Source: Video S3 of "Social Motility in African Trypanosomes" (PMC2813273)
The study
The authors grow the procyclic (tsetse fly midgut) form of the parasite Trypanosoma brucei on semisolid 0.4% agarose plates instead of in suspension culture, and use time-lapse and video microscopy to ask how contact with a surface affects the parasites' motility and behaviour.

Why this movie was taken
To watch neighbouring groups of parasites on the agarose at higher magnification and time resolution. A suspension culture (50 µl) was spread over the plate, which was kept at 28°C, 5% CO2 in a humidified stage chamber and filmed with a 10x objective. The view is a single greyscale panel; no fluorescent marker is described. No knockdown or treatment is stated for this movie; which of the procyclic lines was used, and the exact time after plating, are not given. Recorded in real time, extracted at 1 frame per second and played at 30 per second (30x); elapsed time 10 min 57 s. The related still figure has a 20 µm scale bar; no scale is visible in the frames seen.

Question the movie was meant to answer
What do neighbouring groups of parasites, and the cells at their edges, do over about 11 minutes?

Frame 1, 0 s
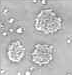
Each elongated body is a procyclic *Trypanosoma brucei*, the form that lives in the tsetse midgut. Its single flagellum emerges near the posterior end and runs attached along the body to the anterior tip. In other work, waves travelling from tip to base drive the cell forward with the flagellar tip leading (PMC9536576). In suspension such cells swim largely as individuals, but in the fly they live against tissue surfaces. The agarose therefore tests whether surface contact changes how they move and whether they act together, and in particular how neighbouring groups and their edge cells behave.

At the start, many parasites are already assembled into three separate, compact communities, one larger than the other two, with nearly empty agarose between them. Many rim cells lie lengthwise along the boundary, giving each group a fairly continuous edge, while interior cells are too crowded to orient one by one. A few edge cells point outward instead, including one on the smallest group facing the gap. Compact refractile bodies outside are probably single parasites or small clusters. One isolated, slender and curved body, probably a lone parasite, lies between the middle group and the refractile bodies on its lower side.

One frame cannot show motility or how the groups formed. Active gathering, division in place and confinement by capillary forces in a shared fluid film all remain possible; cells leaving or crossing the gaps would argue against purely passive confinement.

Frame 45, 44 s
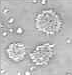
The parasites are motile inside the groups, while each community stays together. Interior and rim cells change position and orientation every few seconds, presumably driven by flagellar beating, yet no cell clearly leaves. The boundary behaves as a deformable margin that cells push from within. In the group beside the smallest one, edge cells poke into the gap at 7 s, the margin is smooth again by 15 s, and a slender projection reaches most of the way toward the neighbour at 29 s before shortening. Another brief projection faces the largest group at 37 s and is gone by 44 s.

By 44 s this group is stretched obliquely, bulging toward the smallest group but also away from it, so directed attraction is not established. Pushing against a surface-tension-bounded fluid film would explain why projections retract; cell-cell adhesion could contribute. The refractile bodies outside stay put, perhaps because they are isolated cells lacking enough fluid to swim, or are non-motile.

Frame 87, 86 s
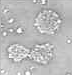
The two neighbouring communities make contact and become joined by a fluctuating bridge. Cells of the middle group push into the gap by 51 s, and a thin strand spans it at 58 s, but the gap is clear again at about 60–62 s. A pointed tip reaches the smallest group's rim at 64–66 s, and at 72–76 s a compact bright body, probably one or a few parasites, sits in the bridge. By 79 s the connection is broader, and by 86 s the smallest group has lost its round outline and stretches toward its partner, so both populations now meet at a crowded neck. Whether individual cells have crossed cannot be resolved.

Flagella-driven pushing probably brought the margins together, after which joined fluid films would let cells swim into the neck. Surface tension could help, but the fluctuating link suggests that fusion was not instantaneous. Repeated extension on this side makes attraction more plausible, although the middle group also pokes outward elsewhere at 79 s. The largest community remains separate and round despite its restless interior.

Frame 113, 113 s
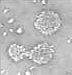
The two communities stay joined by a narrow neck but do not merge further, so each keeps its own rounded body. By 90 s the neck has narrowed and the smallest group has rounded up again. The neck is pinched almost to a crossing point at 98 s, is a broader band at 100 s, pinches again at 102 s, and is thicker at 113 s, with curved bodies crowding its lower edge. A channel that opens and closes within two seconds probably admits parasites in bursts, but it is too narrow for single cells to be told from its margins, and net transfer of cells cannot be read.

Two freely flowing drops would usually round up into one. Pinning of the fluid film to the agarose, or cell-cell cohesion within each group, probably holds the dumbbell shape while flagellar pushing reshapes the neck. The middle group also pokes outward on its far side at 108 s, so its activity is not aimed only at its partner. The largest group remains separate.

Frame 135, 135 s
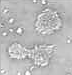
The joined communities keep exchanging shape through their neck, while the middle group also advances away from its partner. The neck is broad at 120 s, narrows with smooth concave sides at 124 s, and is broad again by 135 s. Such margins fit a continuous fluid film bridging the groups, which probably lets cells swim between them, though no crossing cell can be followed.

Edge cells at the middle group's far corner poke out at 117 s, pull back by 120 s, then extend from 124 s into a longer projection at 135 s, leaving the group angular. Outward pushing evidently can outlast the few-second pokes seen earlier, and here it points into empty agarose. On the lower side, another point reaches toward the isolated curved parasite at 131–133 s and draws back by 135 s; that parasite has not moved since the start.

The largest community now probes too: a slender projection, perhaps one or a few cells, reaches to, or almost to, the refractile bodies beyond its rim at 120 s and is gone by about 125 s. Those bodies do not change. Sensing of them is possible, but random flagella-driven pushing would look the same.

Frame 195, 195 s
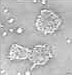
The middle community reaches the isolated curved parasite on its lower side and holds on to it. That body has lain still in the gap since the start. The margin closes on it by 141 s and joins it at 143 s, and from 145 to 195 s it forms the tip of an arm, thick or thin, that runs continuously into cells lined along the rim. A motionless lone cell thus becomes part of a moving margin, perhaps because the community's fluid reaches it, although edge cells lying over it would look alike. The arm stops short of the refractile bodies beyond, so sensing them is possible, but a fluid track kept open by beating cells would also explain its persistence.

The far-corner projection meanwhile pulls back by about 165 s, so not every outward advance is maintained. A faint mark stays on the agarose where that corner had been, perhaps residual fluid or shed material, as expected if advances wet the surface. The neck still fluctuates, narrow at 145 and 175 s and broad at 185 s, but at 195 s the smallest group tapers into it and its rounded body is less distinct. The largest community becomes angular, with rim cells aligned along straight edges, probably pushed from within, yet remains separate.

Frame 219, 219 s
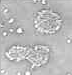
The two joined communities now behave more like one body: the neck stays wide and full of parasites. It still dents briefly at 207 and 215 s but never pinches to the near-point seen at 90 s. By 219 s elongated cells crowd the junction and only a notch on its lower side marks the old boundary. This fits progressive coalescence of their shared fluid and cells, although no individual can be followed across.

The smallest group meanwhile pushes away from its partner, making a pointed outer end from about 203 s that becomes a blunter tip lined by curved rim cells at 219 s. The middle group's opposite margin draws inward over the same period. Cells or fluid may be passing through the wide neck toward the smallest group, but independent reshaping of each end is equally possible.

The arm toward the refractile bodies persists, shorter and without touching them. The largest community rounds up again and remains separate despite constant internal rearrangement.

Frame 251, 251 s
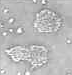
The joined communities now hold together as one elongated body whose neck no longer pinches, and the smallest group sustains an outward advance at its free end. The junction is now nearly as broad as the groups it joins and is as full of parasites as the rest, as expected if the two share continuous fluid. I still cannot follow any cell across, and the lengthwise texture at the junction is no stronger than in the unconnected largest community, so it does not show cells streaming through.

The blunt tip at 219 s becomes pointed by 224 s and stays so, varying in sharpness, until by 251 s it ends in a slender projection with cells behind it converging on the point. That alignment suggests several flagellated cells pushing the same way, although a tapering fluid margin could also align them passively. The tip faces empty agarose, so no neighbour is obviously drawing it out.

The arm toward the refractile bodies also persists, fainter at 246 s, without reaching them. Two long-lived projections at different sites suggest that outward probing continues after fusion. The largest community stays separate; its rounded outline flattens along one edge by 251 s while its interior cells keep rearranging.

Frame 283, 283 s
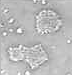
The fused community gives up its advance at the smallest group's free end while the middle group's outward push broadens. The pointed tip is still present at 262 s, but from 267 s that end is blunt and lined by rim cells. The advance I called sustained therefore lasted about a minute and was reversible. Its cells probably turned or stopped pushing together, letting surface tension or cohesion pull the margin back.

On the middle group's lower side, the slender arm gives way by 272 s to a broad-based corner that still points at the refractile bodies without reaching them. By 283 s this group is angular, with fairly straight edges between corners, as expected if cells push hardest at a few points and the fluid margin is stretched between them. Attraction to the bodies remains possible, but other corners face empty agarose.

The junction stays wide, supporting a stable fusion. The largest community stays rounded apart from a small bump on its outer side, which also faces no neighbour, and remains separate.

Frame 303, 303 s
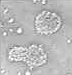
The fused community stretches into one nearly continuous body, then relaxes into two rounded lobes that remain broadly joined. At 290–293 s its upper margin is almost straight, with cells lined along it and the waist there erased. From 296 s the smallest group's end rounds up, and by 303 s a notch is back on the upper side. Fusion is therefore holding, but the old boundary has not dissolved. Cohesion or a pinned fluid film probably preserves the two-lobed shape whenever outward pushing eases.

The lower corner sharpens into a slender tip from about 289 s. The broad corner behind it then withdraws, and from 295 to 303 s a small elongated element stands just outside the rim. It has the same place and slant as the lone curved parasite joined at 143 s, so the margin has probably pulled back and left that parasite behind, although the end of a very thin projection would look similar. Nearby, a ring-like form at 300 s suggests a tightly curled edge cell.

The largest community keeps a small outer corner until about 297 s, rounds up again and stays separate.

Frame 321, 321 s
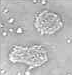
The fused community stretches back into one body, and its lower edge again sends out an arm that now all but reaches the refractile bodies. The small bright element outside the rim is still distinct beside a strand from the margin at 311 s and is taken into a pointed corner by 315 s. Renewed contact with a parasite left behind fits this best, though a thin projection that thickened cannot be excluded. By 321 s an elongated parasite, or a few end to end, lies along that arm, with little or no gap left; true contact with the refractile bodies cannot be resolved. Repeated extension at this site strengthens the case for attraction, but a wetted path left by earlier advances would also make it easier to re-enter.

The upper notch fades, and by 321 s long cells line a nearly straight upper margin while the lower waist is shallower. The two-lobed shape is therefore a recurring relaxed state. The smallest group's free end narrows at 309–312 s, then broadens again.

The largest community bulges on its outer side at 309–312 s, becomes polygonal by 321 s and stays separate.

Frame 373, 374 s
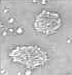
The fused community takes the lone parasite on its lower side with it, then touches one of the refractile bodies and changes it. As the middle lobe rounds up and withdraws its arm, between about 325 and 333 s, nothing is left at the spot where the small element stood, so that parasite was probably recruited at last. A short tip returns by 348 s and becomes an oblique arm that meets the nearer, brighter refractile body at about 368 s. That body, unchanged since the start, now swells and shifts toward the arm. Fluid or cells entering a small, dry cluster could free its parasites to move, although edge cells lying over it would look similar. The body beside it does not change.

The community meanwhile cycles between two lobes and one body, and by 374 s is again a single tapered mass. Its free end advances to a point at 348 s, blunts by 357 s, then tapers again at 374 s. Projections recur at favoured sites, probably whenever several cells happen to push together.

The largest community pushes out a corner at 348 s, loses it by 357 s, and stays separate, so fusion is not inevitable between neighbours over this time.

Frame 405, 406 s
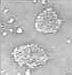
The fused community now rounds up into a single oval, so its two populations share one body even when outward pushing eases. Its free end stays pointed through 390 s, then becomes blunt and lined by rim cells by 395 s. The lower waist, still indented at 385 s, straightens at 390 s and bulges outward by 401 s, with no notch returning by 406 s. This weakens my claim that two lobes are its relaxed state: continued stirring by flagellar beating has probably loosened whatever cohesion or film pinning kept the old boundary.

The corner facing the refractile bodies recedes after 390 s, but the contacted body does not go back to its old form. A small bright element stands beside it at 382 s, and from about 391 s it reaches up toward the margin, touching or nearly touching it at 395–399 s. Parasites freed within the cluster, or cells left there by the earlier contact, are probably moving.

The largest community becomes more active. From round at 379 s, it develops an upper lobe beside a deep cleft at 395 s, then a sharp tip at 401 s that blunts by 406 s. The tip points away from the fused neighbour, roughly toward other refractile bodies, so this push does not suggest attraction between the two communities.

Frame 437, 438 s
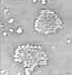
The fused community now makes its first lasting link to one of the refractile bodies, the one already altered since 368 s. Its margin bulges toward that body at 411 s, reaches or nearly reaches it by 417 s, and tapers into a point meeting it at 422 s. An elongated parasite, or a few in line, spans the junction at 427 s. The link then widens, and by 438 s a curved strand runs from the community's edge along a body that has become broader and forked.

The retreat at 406 s was therefore only a pause. Because the body had lain unchanged until it was touched and has kept changing since, cells or fluid are probably entering a small, previously isolated cluster and freeing its parasites to move, although arriving cells curling around it would look similar. Repeated advances at this site favour attraction, but a wetted track could also guide them.

The community loses its oval outline and becomes angular, with some edge cells pointing outward at its free end. The largest community loses its upper tip and cleft, rounds up at 422 s, then pushes out a side corner by 438 s, still separate.

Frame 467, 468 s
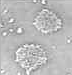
The fused community holds its link to the refractile body and draws up around it, making this contact more durable than the earlier approaches. The link persists from 438 to 468 s. By 448 s the concave margin beside it has filled in, and the community becomes a compact teardrop tapering into the junction. The contacted body changes from forked to compact, then to a narrow, elongated element at 468 s, while the body beside it stays unchanged. This supports a joined fluid film and probably moving parasites at the junction, but not proven incorporation.

At the free end, the outward-pointing cells of 438 s give way to cells lying along a smooth, curved rim by 448 s. Corners then re-form there, so alignment along the edge is another transient state.

The largest community keeps its side corner until about 463 s and, from 448 s, extends a slender tip on the opposite side toward other refractile bodies. That tip blunts by 468 s without reaching them; opposed pushes argue against one shared direction.

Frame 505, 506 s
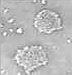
The fused community now takes the contacted refractile body into its own outline, the strongest evidence so far that a community can absorb a small neighbour. A narrow neck still joins them at 474–481 s, the body curls at 487 s, and by 493 s the community's margin runs down into it as a broad corner. That corner is briefly blocky at 500 s, then at 506 s tapers again, with elongated cells lined along its straight edge. From first touch at 368 s this has taken a little over two minutes. Shared fluid probably lets parasites on both sides mix, although the body's own cells cannot be told apart from arrivals. The refractile body beside it remains separate and unchanged.

Slender projections on the opposite side at 474 s are gone by 481 s, so most outward pushes still fail.

The largest community's tip toward the refractile bodies, which I called blunted at 468 s, is sharp again at 474 s before fading by 493 s. Its opposite corner meanwhile re-forms from 487 s, and at 506 s ends in a slender point with rim cells aligned behind it. The two communities stay separate.

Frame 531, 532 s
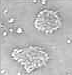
The fused community now pushes out a broad lobe on the side of the refractile body it has not absorbed, while keeping hold of the one it has. The lobe starts as a blunt point at 515 s, and by 523 s it is a wide, square-ended advance, which persists at 532 s with bright, elongated cells along both flanks. Many cells pushing roughly the same way would explain why this advance is broad, although fluid drawn into the lobe could also align them.

The former refractile body's site remains a corner of the community, with cells angled around its tip at 532 s, so incorporation has held for nearly half a minute. The lobe extends past the neighbouring body, which stays separate, so this push need not be attraction to it.

The largest community's corner repeatedly blunts and sharpens, pointing out again at 528 s before its rim rounds up by 532 s. It remains separate.

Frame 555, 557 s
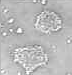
The fused community trades one advance for another: the broad lobe withdraws while the corner at the absorbed refractile body's site grows into a narrow arm. The lobe is still wide at 536–540 s, then shortens by 549 s to a blunt end edged by a curved rim cell. Meanwhile the corner narrows and pushes outward from 540 s, and by 549–553 s elongated cells lie side by side along a stalk that reaches the edge of the view, so its full length and any target are hidden. The neighbouring refractile body stays separate.

A shared volume of cells and fluid would explain one part retreating as another extends, although the two changes may be independent. The absorbed body's site is probably an already wetted route, easier to push through; attraction to something beyond the view is equally possible.

The largest community re-forms a side corner at 540–554 s, which is rounded at 557 s, and stays separate. A small bump now faces the fused neighbour, but the gap remains wide.

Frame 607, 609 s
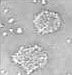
The fused community draws its narrow arm back without leaving a separate refractile body behind in view, which strengthens the case that the small cluster was truly incorporated. The stalk still reaches the edge of view through 574 s, shortens by 583 s and is a blunt corner by 592 s. At 600 s elongated parasites lie along a straight margin beside that corner, and by 609 s bright cells push it outward again. Return to the same site fits an easily re-entered wetted route, though attraction remains possible.

The side that earlier formed the broad lobe also changes: a point at 574 s gives way to a flat rim lined lengthwise by cells at 592 s, then to a tapered end with several cells angled outward at 609 s. Its cells probably alternate between gliding along the margin and pushing together against it.

The largest community stays mostly round from 574 to 592 s, then becomes polygonal by 609 s, with long cells along one straight edge. It remains separate from its fused neighbour.

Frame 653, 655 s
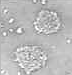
The fused community pulls in its tapered end and then pushes out elsewhere, so its margin is still being reshaped as the movie closes. By 617–624 s the outward-angled cells give way to cells lying along a smooth, curved rim. By 640 s that rim splits into two corners with a hollow between them, one a thick projection, probably one or a few parasites pushing together into empty agarose. It leans back by 647 s, and the end is nearly flat at 655 s. The corner at the absorbed body's site narrows to a short stalk at 624–632 s, then shortens to a bright tip; whether that tip is separating is unresolved. The neighbouring refractile body stays apart.

The largest community rounds up, forms brief corners at 632–640 s and remains separate. Over 11 minutes, then, edge cells probe repeatedly and mostly retreat, but two groups fuse and probably take in first a lone parasite and then a small cluster, both of which lay still until touched. Pushing within a shared film, cohesion and attraction could all contribute; this movie alone cannot separate them.

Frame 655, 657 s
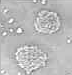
The two communities end the movie as separate, still-active bodies, and only their margins change in these last two seconds. In the fused community, cells on one end now lie along a smoothly curved rim, where corners and faint outward extensions stood at 655 s. This fits edge cells turning from pushing outward to gliding along the boundary, although so short an interval cannot show that the change lasts.

The bright tip at the absorbed body's site is joined to the community by a short, tapering neck, with the margins converging on it. That argues against the separation I left open at 655 s, while the neighbouring refractile body remains apart.

The largest community is rounder, with long parasites lying in parallel along much of its rim and mixed orientations inside. Such alignment probably arises when motile, elongated cells meet a confining fluid edge, but active cell-cell alignment could contribute.

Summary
Procyclic trypanosomes on agarose form crowded communities in which motile cells are held within a shared boundary. Their attached flagella probably drive the motion, while a surface fluid film, cell-cell cohesion or both hold the margin. In other work such cells swim in a fluid layer on the gel, stop at its border facing outward, and turn back (PMC7987620). Here many rim cells lie along the edge; others push it outward, and most projections soon retract.

Three communities are separate at 0 s. The middle and smallest bridge their gap at 58–86 s, and the link pinches repeatedly to about 102 s. The neck widens and stays broad from about 219 s. The pair alternates between two lobes and one body until it rounds into a single oval at 401–406 s. Its lower edge meets a lone, still parasite at 143 s and has probably taken it in by 333 s. It first touches a refractile body, probably a small cluster, at about 368 s; that body then begins to change, is linked from 417 s, and is within the outline by 506 s. A bright tip near its original site at 657 s leaves full mixing unproven. The largest community also probes but stays separate throughout.

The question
Neighbouring groups probe with transient projections, and some merge: two of the three join within 90 s and become one body by about 400 s. Edge cells alternate between lying along the rim and pointing outward, often several together, and projections can pick up isolated neighbours. The movie answers what the groups do clearly: compare 0 s (separate), 195 s (necked), 321 s (one body with an arm), 506 s (refractile body joined) and 657 s (still fused, largest group apart). It only partly answers what individual edge cells do, because none can be followed across a junction and orientations inside the groups are not reliably resolved. It does not show whether groups sense each other: repeated advances fit attraction, but projections also enter empty agarose.

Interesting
1. Isolated bodies lie still while grouped cells churn, but the one refractile body that was touched starts to change only on contact, while its untouched neighbour never does. In a closer movie from the same study, an isolated elongated cluster likewise lies unchanged until a projection meets it and is later gone from its place. Contact may deliver the fluid needed for swimming, or arriving cells may move passive ones. The timing is clear, the cause uncertain. Adding a tiny droplet, with viability staining, would test it.

2. Merging takes five to six minutes after first contact, with a fluctuating neck, unlike the rapid rounding expected of two free drops, and the pair's combined area does not grow. Cohesion or film pinning may preserve the old boundary until flagellar stirring loosens it. I am moderately confident of this slow course. Fusion is not a general rule: larger advancing projections of this parasite avoid one another (PMC7426175). Differently labelled groups would reveal mixing, and immobilised cells or motility mutants would test flagellar stirring.

3. Projections return to one site from about 145 s until the end, even after the refractile body is absorbed. Earlier advances may leave a wetted path, or a cue may draw cells there. A faint mark that stays on the agarose where another corner withdrew, at about 165 s, hints that advances do leave something behind. The recurrence is clear, but either mechanism is a guess. Fluid-film imaging, and comparing live clusters with inert beads as targets, could separate them.

